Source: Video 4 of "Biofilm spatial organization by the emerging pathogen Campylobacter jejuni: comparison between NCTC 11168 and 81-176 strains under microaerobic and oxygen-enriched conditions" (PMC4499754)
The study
The authors grow biofilms of two C. jejuni strains, NCTC 11168 and 81-176, in static 96-well plates with a thin clear base, under low-oxygen or oxygen-enriched gas, and compare their structure by confocal microscopy.

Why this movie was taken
It is one of four movies used to look at cell movement at different depths in biofilms after 48 h of cultivation. From the text, this one is wild-type NCTC 11168 in the middle part of the biofilm; the file has no descriptive caption and the frames carry no label. The gas condition is not stated for the movies. Green is Syto 9, a cell-permeable dye that binds nucleic acids and so stains cells and any extracellular DNA in the matrix. Single panel, inverted confocal, 40x water objective. 37 frames of 512 x 512 pixels; frame interval and scale are not given for the movie (the study's z-stack images cover 375 x 375 µm).

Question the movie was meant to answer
Do cells move at this level of the biofilm, and if so, how many, how, and where?

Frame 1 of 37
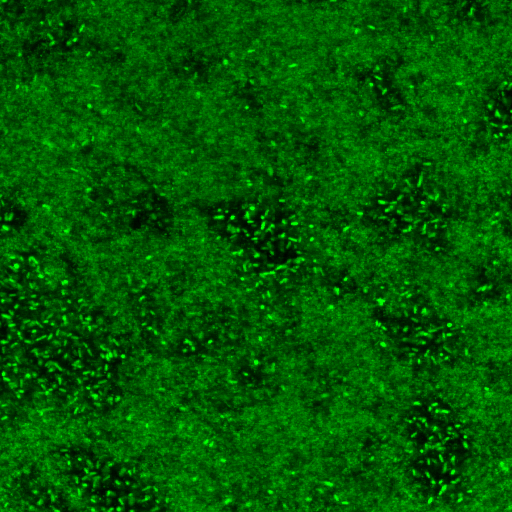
Campylobacter jejuni is a small, curved, microaerophilic rod that normally carries a flagellum at each pole. In other work its rotating flagella drive a corkscrew swim that copes well with viscous surroundings, and they also help cells attach and aggregate. In a biofilm, cells held by contacts with neighbours and by extracellular polymers, including DNA, can coexist with cells that still swim. The movie tests which of these states wild-type NCTC 11168 cells occupy halfway up a 48 h biofilm.

The population is already divided into patches at this depth. Sharply defined short rods, with some round profiles, gather in loose clusters, the largest at the left edge and others scattered across the field, where they lie in many orientations with dark gaps between them. Between clusters, Syto 9 gives a grainy haze with only scattered distinct cells. That haze may be extracellular DNA in the matrix, but out-of-focus cells or cells swimming fast enough to smear during the scan could look similar. The round profiles may be coccoid cells or rods seen end-on.

The crisp outlines suggest that clustered cells are held, or moving slowly, during the scan, but one frame cannot show motility; later frames must test whether these rods keep their positions.

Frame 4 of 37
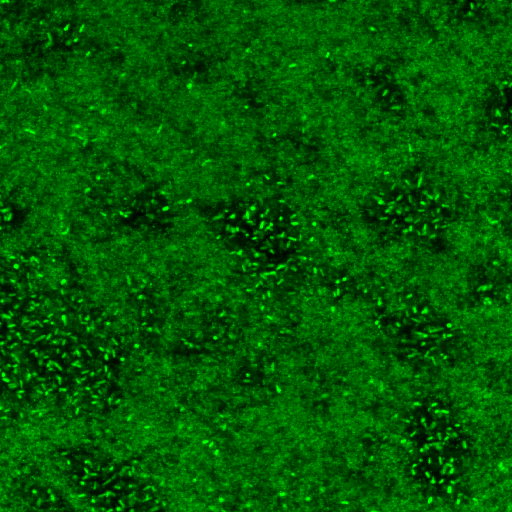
Two mobility states now separate. Most clustered cells are held in place: in the large left-hand cluster, a bright round cell, a nearby bright cell and most of the rods around them keep their positions through all four frames, and rods in the central and right-hand clusters do the same. Contacts with neighbours and matrix polymers probably anchor them, though a few changes within clusters could be cells wriggling, turning or tilting out of focus.

Between clusters the cells are mixed. Somewhat over half of the sharp profiles hold their places, while the rest appear in new spots or vanish, so lying outside a cluster does not by itself mean being free. In the sparse patch left of the central cluster, several sharp rods have appeared where the cells were few and dim. This turnover fits flagellar swimming through the focal plane, but passive movement could add to it, and no continuous track is resolved. The haze keeps its grain pattern through all four frames, so swimmers smeared by the scan are an unlikely main source; fixed matrix or held cells just out of focus fit better.

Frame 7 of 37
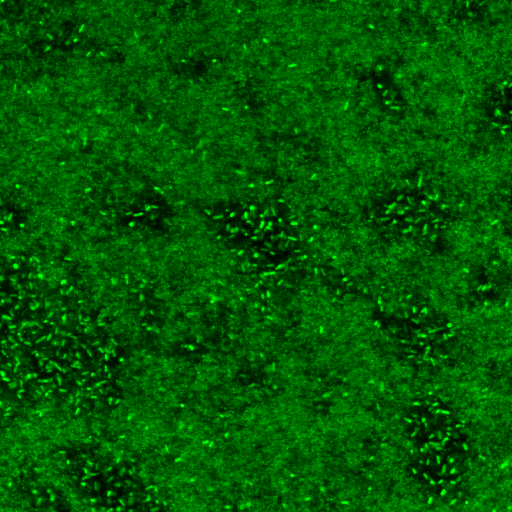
Anchored and mobile cells keep coexisting, and mobility is not confined to the haze. In the sparse, dark patch left of the central cluster, the set of rods changes at every frame: bright cells near its right side give way to others, only a few dim ones are left, then several sharp rods reappear in new places. A rod at the patch's left edge stays throughout, as do the bright round cell and its bright neighbour in the large left-hand cluster. Because these landmarks hold, focus drift alone is a weaker explanation; flagellar swimming through the plane is more likely, though no individual can be followed.

Between the left-hand cluster and this patch, a curved profile lingers for three frames while changing shape, then gives way to small, faint profiles. It is probably a cell turning or wriggling while loosely held, but successive swimmers could look similar.

The clusters neither disperse nor visibly grow, so local exchange leaves the overall architecture intact.

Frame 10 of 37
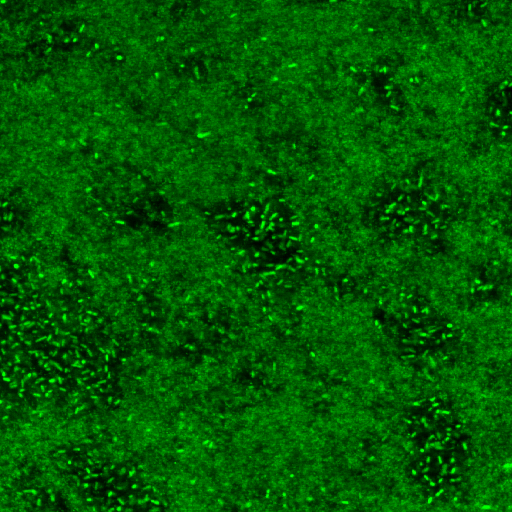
Some cells in the haze now look attached but able to turn, an intermediate state between fixed and free. Beyond the sparse patch left of the central cluster, a rod stays at one spot while its long axis turns steadily from steep to nearly horizontal over four frames. Near it, rod profiles keep occupying another small area but change orientation and brightness. The first is probably one cell pivoting about a local attachment, driven by its flagella or by passive forces. The second could be a tethered cell or successive visitors.

The patch itself keeps exchanging cells. Its three bright rods are gone one frame later, and different rods then appear at its edges, while the rod on its left edge still holds. The patch stays dark despite this traffic, so passing cells do not fill it with haze, which fits a haze made of fixed material rather than of swimmers.

The round cell and several rods in the central cluster hold position, and so do most rods in the large left-hand cluster, where only a minority turn, tilt or are replaced.

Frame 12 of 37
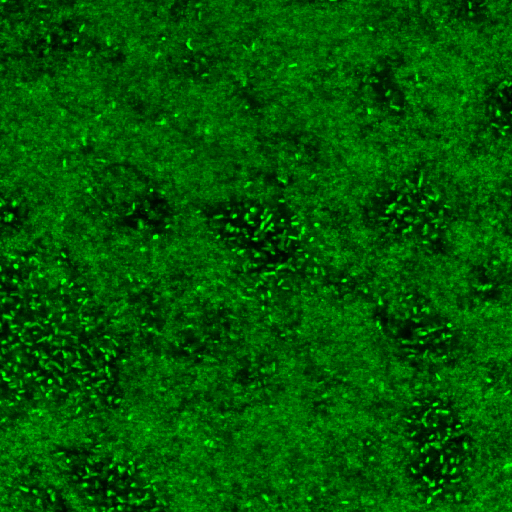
Some cells in the haze keep changing orientation and leaving, which suggests loose, reversible attachment, while the pivoting rod from the last interval settles. That rod holds its spot and its new, nearly horizontal orientation, and in the last frame a second, brighter cell overlaps it, so its tether has lasted through the turn. Between this rod and the central cluster, a different bright rod swings from nearly horizontal to oblique and then leaves only a faint, blurred profile; it probably tilted or moved out of the plane, or it detached.

At the sparse patch's border, a bright rod is followed by a steeper one just outside the patch, then a compact profile slightly farther on. One cell that moves a body length or two and then tips end-on would explain this, but successive swimmers would too. A curved cell also arrives at a small dark patch above and remains for the next frame, so it may have paused there.

Anchoring still holds nearby: the central cluster keeps its round cell and adjacent oblique rods, and many isolated haze cells stay put. The cluster at the lower right also keeps almost all of its rods in place, with only a few turning or changing brightness.

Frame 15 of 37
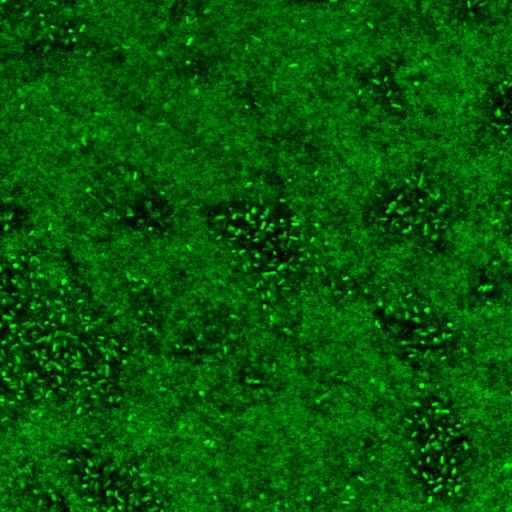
Some of the fixed cells outside the clusters may be held by matrix strands. Beside the sparse patch, a thin thread about two to three cell lengths long now runs from a bright compact cell toward a stationary rod, the left-edge rod noted earlier, and stops just short of it. Only a shorter, fainter streak lay there in earlier frames; over these four frames it becomes a complete straight thread. It has probably tilted or been pulled into the plane, although growth or deposition is possible. It then keeps its place with both cells, so a streak left by a swimmer is unlikely. Because Syto 9 binds nucleic acid, an extracellular DNA strand is a reasonable guess, but a very thin elongated cell is possible.

Swimmers probably still pass nearby: the patch's bright rods give way to dim profiles while rods come and go at its edges. The curved cell that settled at the upper dark patch has apparently stayed, now as a shorter, straighter profile, which supports a longer pause or loose attachment. In the large left-hand cluster the round cell, its bright neighbour and most rods around them hold, with only scattered cells turning or being replaced.

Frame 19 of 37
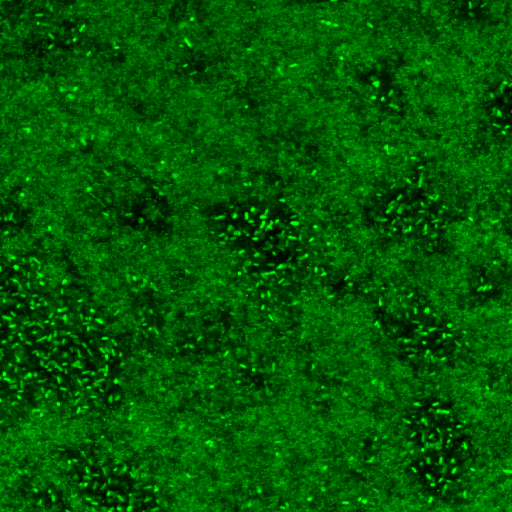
Swimmers can probably enter an anchored site and leave without disturbing it. Beside the lower end of the thin thread, a bright rod appears next to the stationary rod for one frame, then is gone, while the thread and both its cells stay in place. That favours a persistent structure, but does not show whether it is DNA or a tether.

Elsewhere held and passing cells share one small space. In the small dark patch below the thread, between the large left-hand cluster and the central one, a loose row of rods holds for about three frames, then loses its outer members, while the rods in its middle and an oblique rod above them keep their places. The outer cells may have detached or tilted out of focus; nearby landmarks hold, so drift of the whole plane is less likely. The sparse patch also gains several rods, then keeps mainly one compact profile and the faint rod at its edge.

In the large cluster, a steep rod at its edge and an adjacent tight group hold throughout, alongside the round cell and most of the other rods. Only a few reorient or disappear between them, so anchoring there is the rule rather than the exception.

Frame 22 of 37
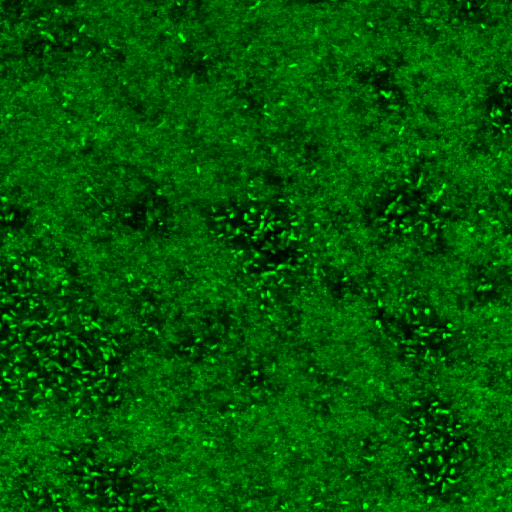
Anchoring and exchange now show most clearly in the right-hand cluster and its surroundings. A steep rod at the cluster's upper edge and several oblique rods along its left side hold through all four frames, so a stable core persists. At its upper right border, a V-shaped pair of rods is joined in the current frame by an elongated, beaded profile. This could be cells arriving end to end, or a swimmer stretched by the scan.

Above this cluster, two compact profiles give way to an oblique rod a body length or two away, then to a steeper one slightly farther on. One cell creeping while it turns would fit, but successive swimmers remain possible. In the small cluster above that, bright cells change at every frame while one rod stays put.

Below and to the right, a side-by-side group of rods persists unchanged in the haze. Lateral cell-to-cell contact may help hold these cells, even outside large clusters. The thin thread also remains, strengthening the case for a fixed structure.

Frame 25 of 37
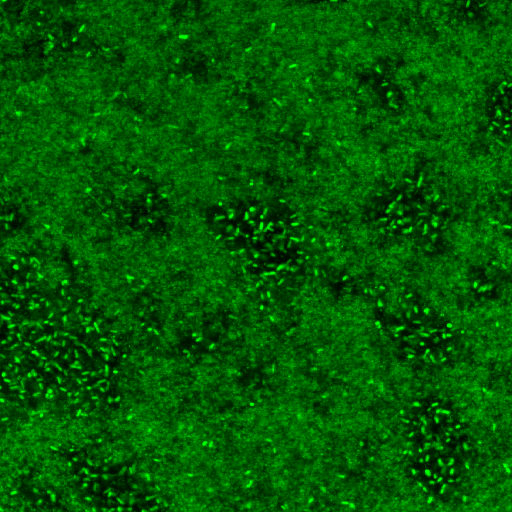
The right-hand cluster exchanges cells at its border while its core stays anchored. The long, beaded profile seen at its upper right lasted only one frame, leaving a single oblique rod that then stays near the same spot. This weakens the idea of stable end-to-end attachment there and favours a passing cell, either smeared by the scan or briefly overlapping its neighbour. The steep rod and the left-side oblique rods hold throughout.

The side-by-side group below and to the right, unchanged until now, probably gains a cell: a rod appears at one end, then remains there as a more compact profile for two frames. It may have docked and tilted, so existing contacts could help capture passing cells, but successive visitors remain possible.

Above the cluster, the possible creeping cell is followed by a compact profile that stays for two frames and vanishes, consistent with a pause and departure. The thin thread persists, and the sparse patch again gains a few sharp rods.

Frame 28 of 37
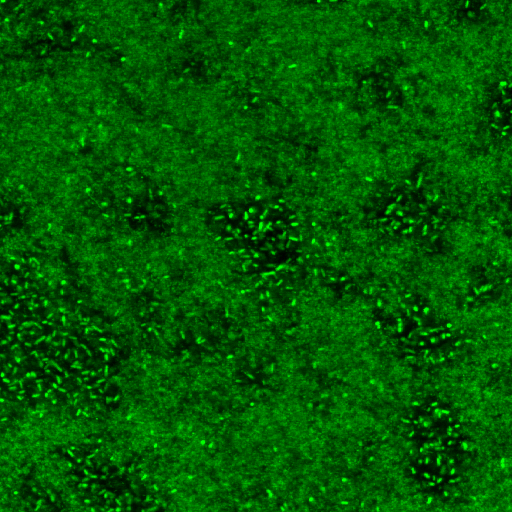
Temporary contacts are forming around stable anchors, and some of them last. In the haze between the large left-hand and central clusters, short rods arranged in an arc hold their places, as they have since the start, and a bright compact cell lies against the top of the arc's left arm in all four frames. A swimmer smeared by the scan would not leave the same arc repeatedly, so one bent cell or several touching short rods are probably held there.

At the thread, a compact profile appears between it and the sparse patch, then lies closer in each of the next two frames, ending beside the lower part of the thread. One cell creeping in would explain this, though successive visitors could too.

The sparse patch changes its bright rods each frame, ending with two nearly end to end. The small dark patch below the thread keeps one compact cell while others come and go around it. Meanwhile the steep rods at the large and right-hand clusters and the central round cell hold. At the right, the side-by-side group stays unchanged and the cell docked at its end remains for all four frames, turning from compact to rod-shaped and tilting against the end rod, so this contact outlasts a passing touch.

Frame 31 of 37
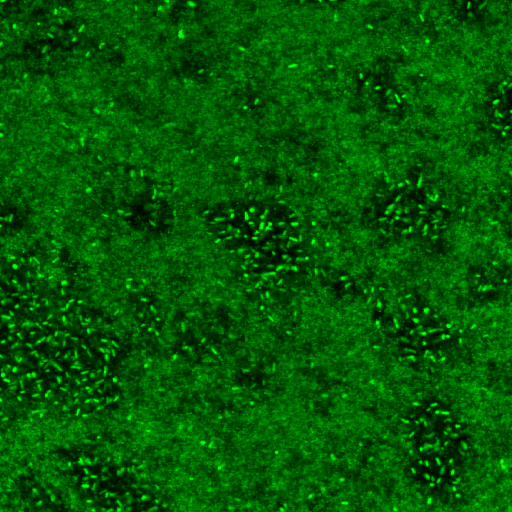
Some contacts in the haze persist while others break. The arc between the large left-hand and central clusters keeps its place and shape through all four frames, partly broken into pieces, with a bright cell still resting on its left arm. A bent cell or a few touching rods are probably lodged there in matrix. At the right, by contrast, the cell docked at the end of the side-by-side group is gone one frame later, while the three rods it touched stay unchanged. It had been at the group for six frames, so the docking was real but reversible.

At the upper dark patch beside the sparse patch, a profile holds one spot, nearly horizontal for two frames, then compact, then steep, while a second appears beside it. A tethered cell tipping and pivoting would explain this, although a replacement is possible.

The visitor at the thread dims, a bright compact profile then touches the stationary rod, and in the current frame a rod lies about a body length beyond it, toward the sparse patch. This may be one slow cell working its way past rather than separate visits. Rods in the sparse patch again change every frame, apart from the faint one at its edge, while the round central cell and the steep rods at both cluster edges remain anchored.

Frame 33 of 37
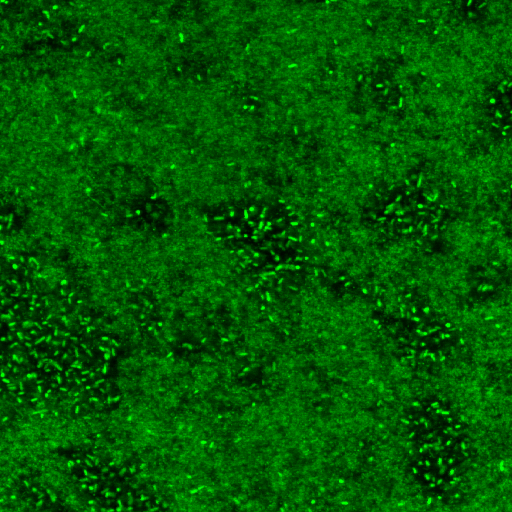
Reversible attachment is again the theme, and one suspected tether does not last. At the dark patch above the sparse patch, the two steep rods are replaced by a single compact profile, then no sharp cell remains. They may have detached or tilted out of focus, so the earlier case for a tethered cell pivoting there is weaker.

In the sparse patch, a rod at the upper border keeps nearly the same place while shortening, probably by tilting. A compact profile at the lower border stays for two frames. Faint, rounded profiles inside may be cells just out of focus, which would mean the patch is less empty than this thin plane suggests.

At the large cluster's right edge, two steep rods stay lined up almost end to end in both new frames, where they have stood since early in the movie, changing only slightly in shape and brightness. Neighbours packed around them probably keep them aligned. The thread and its two cells, the central round cell and the right-hand cluster's steep rod all still hold.

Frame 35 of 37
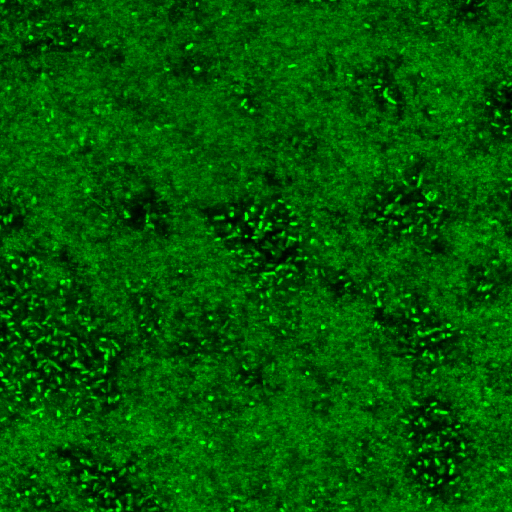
Cells are still docking against others that stay fixed. In the large left-hand cluster, the bright cell near the round landmark gains a compact companion that remains for two frames, so a passing cell has probably stopped against it, though a nearby cell tipping into view would look similar. The rods along this cluster's right edge still form a column in both new frames. Inside the cluster, an arched profile several cell lengths long also keeps its place. Its main limb is a bent cell seen there since the start, which suggests a held chain or filamentous cell rather than a scan-smeared swimmer.

At the right-hand cluster's upper right, a small ring-like profile appears in the current frame, exactly where the V-shaped pair stands. A third cell lying across the open end of the V is the simplest explanation, though a cell circling its attachment could look similar.

The sparse patch again exchanges rods while the thread and its end cells persist. The side-by-side group at the right keeps its three rods in the same places and orientations, so contact between them is firm even though visitors come and go around it.

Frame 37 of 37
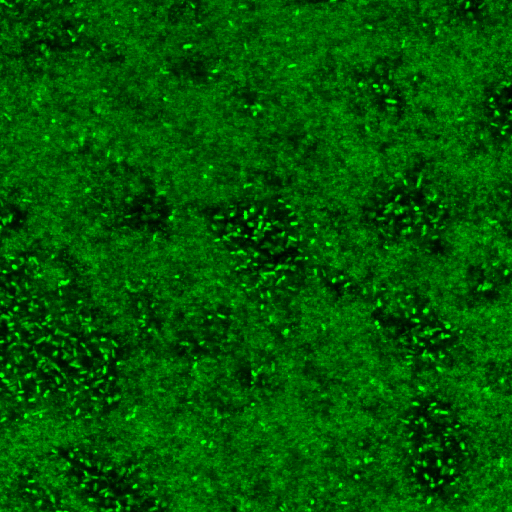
The biofilm ends the movie with anchoring and exchange still side by side. The companion docked against the bright cell in the large left-hand cluster stays, but the pair goes from two compact profiles to one elongated, then bent profile, so the contact probably holds while the cells turn. Between this cluster and the central one, the arc in the haze keeps its old place as a U, which supports a retained bent cell or chain.

Other contacts are brief. The ring at the right-hand cluster opens, leaving the V-shaped pair where it was, so a third cell had probably only touched it. The sparse patch loses its central rods, leaving one compact cell at its border, the faint rod at its edge and dim profiles inside. The column at the large cluster's edge holds.

So cells do move at this depth, but as a minority among the clustered cells. About seven in ten sharp profiles in five clusters have a cell at the same place in the first and last frames, where chance would give about two in ten. In the haze about half do, against one in ten by chance. Flagellar swimming is the likely driver of the traffic, but without resolved tracks and frame timing, speed cannot be measured.

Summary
This 48 h biofilm of wild-type Campylobacter jejuni works as a lasting framework of anchored cells and fixed material through which a smaller number of cells move. Matrix polymers and contacts with neighbours probably hold the anchored rods, while flagellar swimming probably drives most exchange. The frame interval is unknown, so times are frame numbers. From frame 1 to frame 37 about seven in ten sharp profiles in five clusters, and about half of those in the haze, have a cell at the same place; chance would give about two in ten and one in ten. Cells in the sparse patch beside the central cluster are the exception and change at nearly every frame. Some cells turned in place (frames 7–10), and others docked and left, one staying beside a group of three rods for frames 23–28. A thin thread beside the sparse patch, at first a short faint streak, was complete by about frames 12–13 and then persisted. An arc of rods in the haze, the three-rod group and a V-shaped pair at the right-hand cluster are recognisable from the first frames to the last. The clusters neither dispersed nor visibly grew, so the biofilm kept its architecture despite cell traffic.

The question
Mostly yes. Cells do move at this level, but most clustered cells do not. From one frame to the next about nine in ten sharp cluster profiles keep their place, about seven in ten in the haze and about half in the sparse patch. Movement is therefore concentrated in the sparse patch, in the small cluster above the right-hand one, in parts of the haze and at cluster borders, with only scattered turning inside the large clusters. Whole-plane drift is less than a fifth of a cell length and cannot cause this. In the study's other three movies, whose strain and depth are not identified here, the same matching finds almost no cell holding its place beyond chance by the end, so this one is by far the most anchored. These are matched positions, not tracked cells: one cell could replace another, and fading or tilting counts as leaving. Without frame timing, continuous tracks or a non-motile control, speed and swimming mode remain unknown, and flagellar swimming is only inferred.

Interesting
First, the grainy Syto 9 haze around the clusters is fixed. Its pattern persists from the first frame to the last and shifts with the cells, so it lies in the sample and is not mainly swimmers blurred by scanning. It could be extracellular DNA, which C. jejuni biofilms are known to contain and to need (PMC4498105), or held cells and debris just out of focus. Its fixity is fairly sure, its identity a guess. A DNA stain that cannot enter live cells, and DNase, would separate these.

Second, the thread ends just short of a stationary rod where visitors stop. Strands of extracellular DNA have been seen in C. jejuni biofilms before (PMC4148357), so a DNA strand is plausible. A role in catching cells is not supported: visitors lay near this rod in 7 of 37 frames, against a median of 5 for 105 other fixed profiles in the haze, and those of frames 28–30 may be one slow cell. DNase and faster imaging would test both points.

Third, held cells differ in how tightly they are held. A lone rod in the upper haze keeps its position and orientation in frames 1, 10, 22, 31 and 37, while another rod above the sparse patch stays at one spot but turns from steep to nearly horizontal over frames 7–10 and then stays there in the following frames. The first may sit in firm gel and the second hang by one attachment. Their positions are fairly sure, the gel and tether guesses. Tracer beads and a paralysed-flagella mutant would help distinguish these.

